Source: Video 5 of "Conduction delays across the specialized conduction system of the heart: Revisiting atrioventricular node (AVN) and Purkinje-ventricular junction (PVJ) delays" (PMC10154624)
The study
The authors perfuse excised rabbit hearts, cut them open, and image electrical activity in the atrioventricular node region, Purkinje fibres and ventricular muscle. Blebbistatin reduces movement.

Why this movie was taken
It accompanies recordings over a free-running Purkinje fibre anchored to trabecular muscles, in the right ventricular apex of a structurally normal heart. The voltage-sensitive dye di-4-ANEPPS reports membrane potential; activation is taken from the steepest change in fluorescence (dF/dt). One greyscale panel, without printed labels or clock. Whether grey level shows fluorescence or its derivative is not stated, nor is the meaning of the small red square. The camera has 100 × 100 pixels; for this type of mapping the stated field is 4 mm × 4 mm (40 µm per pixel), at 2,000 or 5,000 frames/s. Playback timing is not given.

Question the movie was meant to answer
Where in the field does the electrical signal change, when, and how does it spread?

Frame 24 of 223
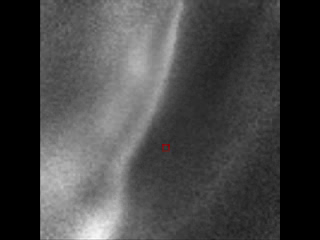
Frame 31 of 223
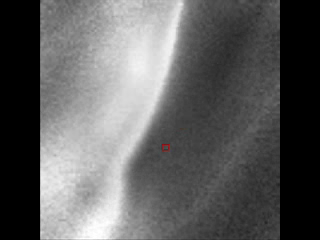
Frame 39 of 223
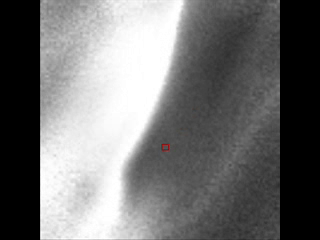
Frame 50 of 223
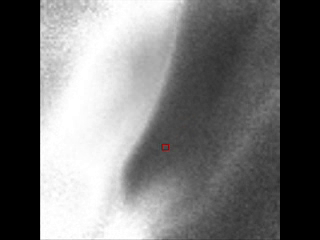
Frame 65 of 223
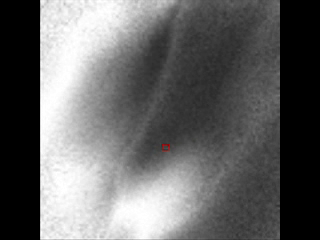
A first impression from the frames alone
Adjoining bundles fire far apart in time and in opposite directions across a sharp boundary. Frames 31-50 show the near side bright up to a sharp edge while the upper far side stays dim. The near side finishes early at the top and later outward and downward, whereas the far side is entered low down and activates upward, so its upper end fires about 70-90 frames after tissue a few tenths of a millimetre away. Excitation therefore follows a hairpin path. Gap-junction continuity only at the lower end, with a cleft or collagen above, would explain it. In established re-entry theory, a long detour around a line of block is one ingredient of re-entry, but this heart is described as structurally normal and nothing re-enters here.

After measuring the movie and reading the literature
Papillary muscle fires later than the wall beside it
In one rabbit heartbeat, the wall left of a sharp line activates roughly 11-15 ms before the upper part of the papillary muscle on its right, which is activated from its lower end upward; the source paper already plots this map as Figure 5.

The cause cannot be tested here: there is no pacing, cutting, histology or depth data. What follows is one beat in one field.

The reader saw something real. After removing repeated frames (about 65 distinct images among 223), the two sides of an oblique line differ by more than 15 images in 53 of 96 rows, all in the upper half. All 1,000 sampled upper-left pixels precede all 700 sampled pixels of the far side. The step shrinks down the line to 2.6-5.9 images in rows 80-97. The largest steps are about 11 ms at an assumed 2,000 frames/s, or 13-15 ms from Figure 5's colour bar by eye. The far side is excited upward; the upper left spreads leftward, but the strip beside the line has no clear direction. 'Opposite directions' is therefore loose.

The supplied match is wrong. By eye the movie reproduces Figure 5, not Figure 4B. Figure 5 shows a papillary muscle beside endocardium and already plots the step and upward wave. The likely cause is anatomy: a muscular column joined to the wall at its lower end, with free edges above. A second step along its right edge, in 4 of 4 rows checked, fits.

The hairpin is the weak part. The smoothest route in the time map does go round the bottom, crossing the line at row 94. But a lower-left spot begins 2.4-3.3 images before the upper-left strip on three of three onset thresholds, although its peak centroid is later. The paper says Purkinje fibres anchor at the papillary base. Wall and muscle may therefore be fed separately from near the bottom, with nothing turning a corner.

Two cautions remain. Double upstrokes fill 52% of pixels, and both peaks run almost smoothly across the line, where dominance swaps. A maximum-derivative map would sharpen such a line. Evidence on scatter is mixed: one hump fades with distance and the other does not. Also, the caption puts muscle before endocardium, while the labelled ENDO region is earliest in both map and movie; the authors may mean endocardium elsewhere.

None of the 5 files opened shows this field: three are AV-node recordings and two are the same PF-cut file. The closest independent result opened is the moderator band, an endocavity muscle joined at its insertions, with latency near 13 ms. The finding is confirmed, ordinary and already in the source paper; only the overlap of upstrokes merits a check on raw traces.

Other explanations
1. Cleft or collagen within one muscle, coupled at the lower end (the reader's view): fits the step profile; Figure 5's labels argue for two structures; no histology. About 0.1 as distinct from the best explanation.
2. Wall and muscle both fed by Purkinje tissue near the lower-left spot (compatible with the best explanation): for it, the earliest onset there on 3 of 3 thresholds and the paper's text that fibres anchor at the papillary base. Against it, no separate focus in the muscle; times rise smoothly from the bridge, and the peak centroid ranks the spot later. About 0.6 that it contributes.
3. Step sharpened by analysis: overlapping upstrokes with a dominance switch; line traces are near-sums of the two sides, R2 0.973-0.996 in 5 rows. Against: residuals reach 35 grey levels, and the dominant peaks really differ by about 20 images. About 0.5 that it sharpens the edge; below 0.05 as the whole cause.
4. Duplicated frames, saturation or display artefact: below 0.03.

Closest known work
Nearest: PMC10154624 (opened), the same recording plotted as Figure 5. What is left as new: only the row-by-row size of the step and the overlap of two upstrokes.
PMC7661046 (opened, passages): sheep and human moderator band, uncoupled Purkinje and muscle compartments, RV-to-band latency 12.7 +/- 6.1 ms, and re-entry through the band. Same: an endocavity muscle joined at its insertions, with a delay of similar size. Differs: species, structure, pacing, histology.
PMC12089142 (opened, passages): Purkinje-myocardial junctions; model delays 5-8 ms; cites Overholt 1984 on unidirectional block between Purkinje and ventricular layers of papillary muscles (not opened).
PMC4164003 (opened, passages): photon scattering in models with cavities; mentions dual-humped optical potentials above intramural re-entry.
From memory only: canine papillary muscle work placing junctions apically; not found by search.

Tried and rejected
Noise, duplication and saturation as the cause. A separate earlier Purkinje upstroke on the line: none clearly seen, though sum fits leave residuals up to 35 grey levels, so a small one is not excluded. Lateral scatter as sole cause of doublets: the right first hump falls with distance (0.53 to 0.20, as scatter would), but the left second hump does not (0.40, 0.36, 0.35, 0.34, 0.41) and leads the opposite muscle by up to 4 images; so mixed evidence. PM speed from single columns was unreliable in one of three (column 55, r -0.29; columns 62 and 70, r -0.98 and -0.89). The PF-cut movie is a weak comparison. Folders for Videos 1 and 3 appeared in a directory listing; only file names were listed, no frames read.

